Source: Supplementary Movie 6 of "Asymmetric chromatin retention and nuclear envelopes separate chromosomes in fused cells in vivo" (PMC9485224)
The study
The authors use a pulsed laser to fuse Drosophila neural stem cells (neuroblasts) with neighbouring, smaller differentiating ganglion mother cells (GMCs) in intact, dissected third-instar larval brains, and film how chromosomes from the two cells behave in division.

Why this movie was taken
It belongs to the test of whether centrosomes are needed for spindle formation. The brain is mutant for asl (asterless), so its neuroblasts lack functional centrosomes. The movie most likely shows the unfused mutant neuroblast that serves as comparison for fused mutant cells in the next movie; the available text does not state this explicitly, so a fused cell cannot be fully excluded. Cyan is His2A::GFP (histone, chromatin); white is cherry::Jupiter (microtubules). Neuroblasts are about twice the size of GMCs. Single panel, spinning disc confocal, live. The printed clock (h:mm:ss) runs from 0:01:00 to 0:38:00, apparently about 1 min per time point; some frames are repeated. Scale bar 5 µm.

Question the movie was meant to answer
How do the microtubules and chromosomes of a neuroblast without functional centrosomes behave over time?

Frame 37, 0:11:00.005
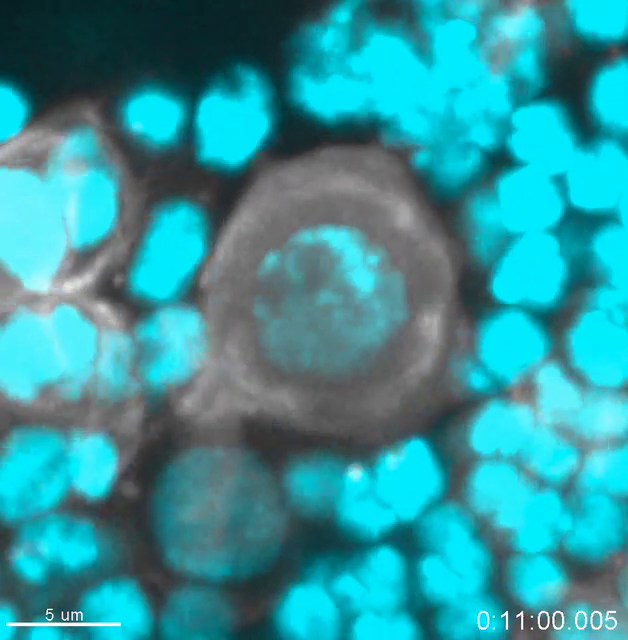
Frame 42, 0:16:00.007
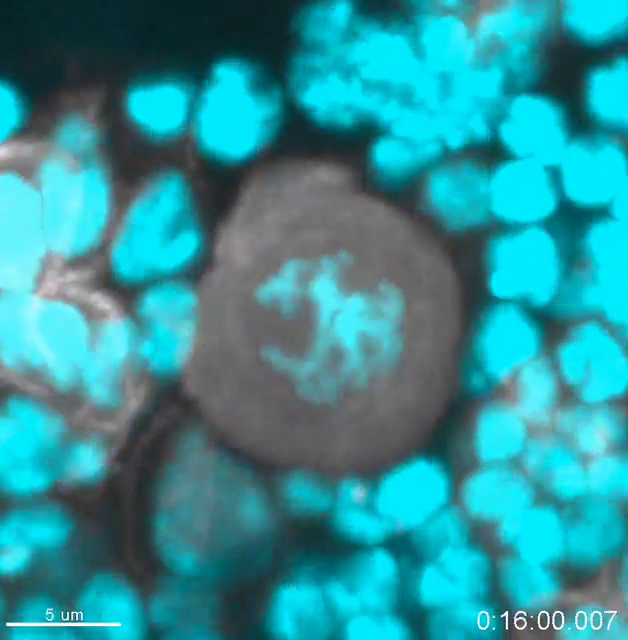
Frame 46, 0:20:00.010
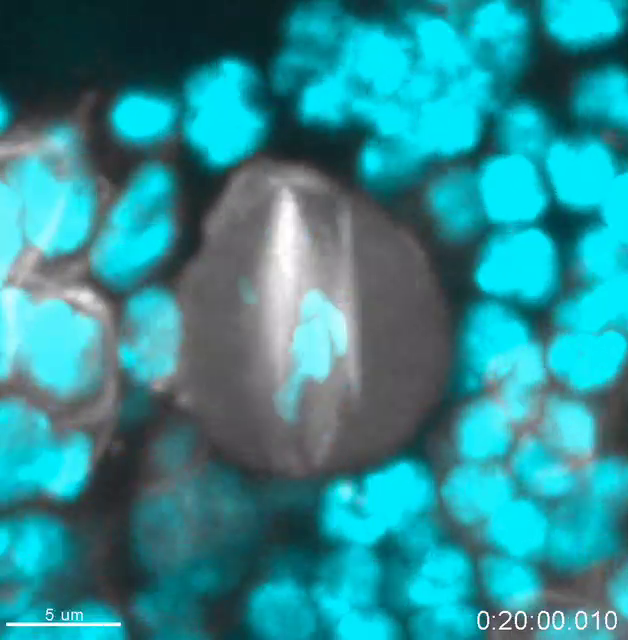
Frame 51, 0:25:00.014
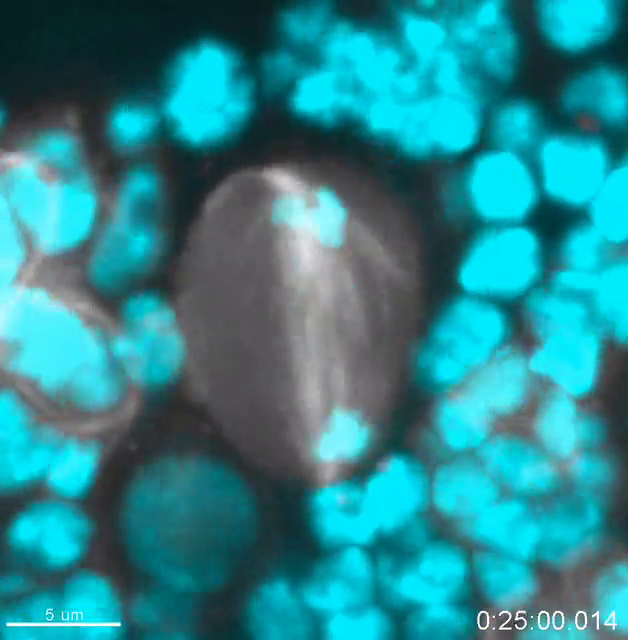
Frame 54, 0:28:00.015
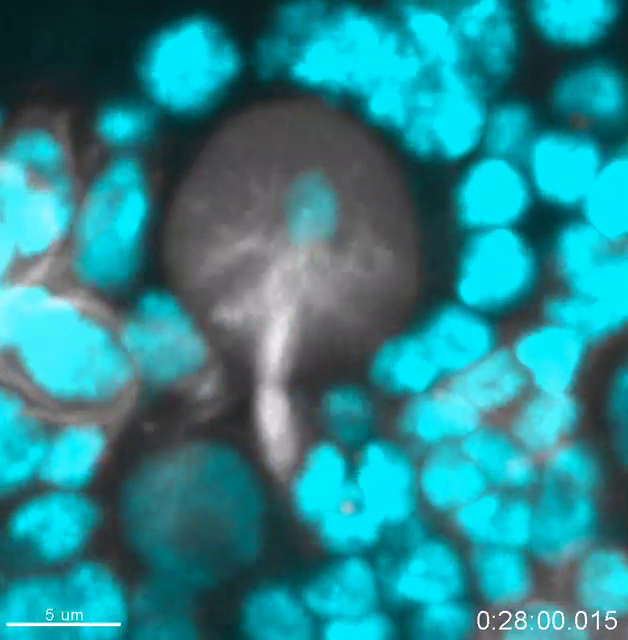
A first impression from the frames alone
A cortical lobe marks the future neuroblast-side spindle pole before spindle fibres are visible. Seen: a lobe bulges from the upper margin at 16-19 min, with a Jupiter-bright arc at its edge by 17 min, while the cytoplasm is almost fibre-free. At 20-21 min the strongest bundle ends at the base of this lobe, and the pole stays there through the spindle's tilt until 24 min. This is the pole kept by the large daughter, and the lobe is gone by 26 min. Known: polarised neuroblasts have apical membrane protrusions that change during mitosis. Inference: without asters, a polarised cortical domain might still capture the spindle's minus ends and set the axis through Pins/Mud-dynein; alternatively, the spindle simply lies along the longest cell axis, which the lobe extends.

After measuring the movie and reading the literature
Surface bulge sits over later spindle end
In one fly neural stem cell without working centrosomes, a small surface bulge appeared about three minutes before the spindle and lay over the place where one spindle end settled; whether the bulge has any part in placing it is untested, and similar bulges are already known on that side of these cells.

Neuroblasts divide unequally along an apical-basal axis that the apical centrosome normally helps to keep. This asl mutant cell lacks working centrosomes and is unfused. The claim to test is that a surface lobe marks where one spindle end will lie.

The decisive tests cannot be run: there is no second unfused asl cell, no polarity or membrane marker, and no perturbation. What follows describes 1 of 1 such cell, and 0 of the 5 other movies opened show the same thing.

In this cell the description holds. A lobe rises 1.4-2.1 um above a circle fitted to the cell body in 8 of 8 frames, 42-49, and points to 96-106 degrees. Fibres first appear three minutes after it is clear. From 20 to 24 min the upper spindle end lies 4-10 degrees from the lobe while the spindle tilts. In two of these five frames the tip measurement may include the bright arc of the lobe; the three cleaner frames give 6-9 degrees. The first bundle begins about 2 um below the cortex, and a second points to 50 degrees. An image step of about 0.6 um at frame 42 may sharpen the lobe's onset. The lobe flattens at anaphase.

The upper side was already distinct at 1-9 min, when the bright chromatin cluster lay in the upper half of the nucleus. Its angle scatters from 143 to 68 degrees and drifts away later, so it does not predict the lobe's direction closely.

My preferred explanation, at about 60%, is a shared polarity: the lobe is a large example of the apical protrusions that form as neuroblasts enter mitosis and vanish after anaphase onset (PMC10331462). Neuroblasts without centrioles are known to keep their axis with partial error (PMC6138640). This is inference. That the lobe holds the pole, that the spindle follows cell shape, that the lobe is a neighbour's process, and that the alignment is chance all remain open at about 8-12% each.

The asl hybrid and three wild-type cells show no lobe of this size, and in a cnb RNAi cell small bumps do not overlie the poles. These were compared by eye.

The paper pictures this lobe in Fig. 3g without comment in the caption or the passage that cites it; Supplementary Fig. 7 and the other main figures were not viewed. What is left as new is small: one large lobe over an acentrosomal spindle end, in one cell.

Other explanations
1. Lobe or cortex beneath it captures the pole (about 8%). For: upper end stays within 10 deg of the lobe while the spindle tilts. Against: bundle starts 2 um from the cortex; 1 of 2 early bundles points elsewhere; 0 of 5 other movies repeat it. Untested.
2. Geometry: spindle follows the longest axis (about 10%). For: upper end under the bulge. Against: the spindle's long axis swings from 88 to 110 deg while the lobe direction is steady; the lobe adds 1.4-2.1 um to a 13 um cell. Cell long axis was not measured reliably (a check failed).
3. Lobe belongs to a neighbour (about 12%). For: a faint line separates it at frames 44-45; dim blobs touch the margin at frames 31-32; at frames 46-49 its median (105-110) exceeds the cytoplasm (90-94). Against: at frames 42-45 its brightness is close to cytoplasm (91-106 against 102-111), no nucleus in this plane, flattens with the cell at anaphase.
4. Chance alignment (about 10%). A random in-plane direction falls within 10 deg in 5.6% of cases, 11% if either pole counts, and this case was picked after viewing.
5. Focus step alone cannot give a lobe lasting eight frames, but may sharpen its onset.

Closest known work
Nearest: PMC10331462 (opened, passages read). Apical actin-based protrusions in neuroblasts entering mitosis, lost after anaphase onset; apical SCAR and protrusions depend on Pins. Same: side, timing, loss. Differs: cells with centrosomes, fine protrusions, no statement in the passages read that they predict the pole.
PMC8174105 (opened, passages): membrane features move apically in prophase and disperse in anaphase. Differs: no cells without centrosomes in the passages read.
PMC6138640 (opened, passages): sas4 mutant neuroblasts keep their axis with 33 +/- 26 deg deviation (n=50), 49 +/- 28 after ablation of the last-born daughter (n=22). Shows that an axis can be kept without centrioles. Differs: no lobe.
PMC1971134 (opened): centriole loss in female germline stem cells, a different cell.
PMC6524966, PMC8641948: abstract openings only.
Left as new: one large lobe over the pole in 1 unfused asl cell. Five searches found no paper on this pairing.

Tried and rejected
Whole-cell threshold merged with neighbours. Circle fits at frames 38, 40, 51-53 failed by eye and are unused. Chromatin-cluster direction as a precise early predictor of the lobe: rejected, because it scatters over 68-143 deg in frames 26-35 and is 25-124 deg in frames 36-41; only "upper half" is kept. Fused cell: rejected by the title card. Repeat in other movies: came out negative, 0 of 5, by eye.

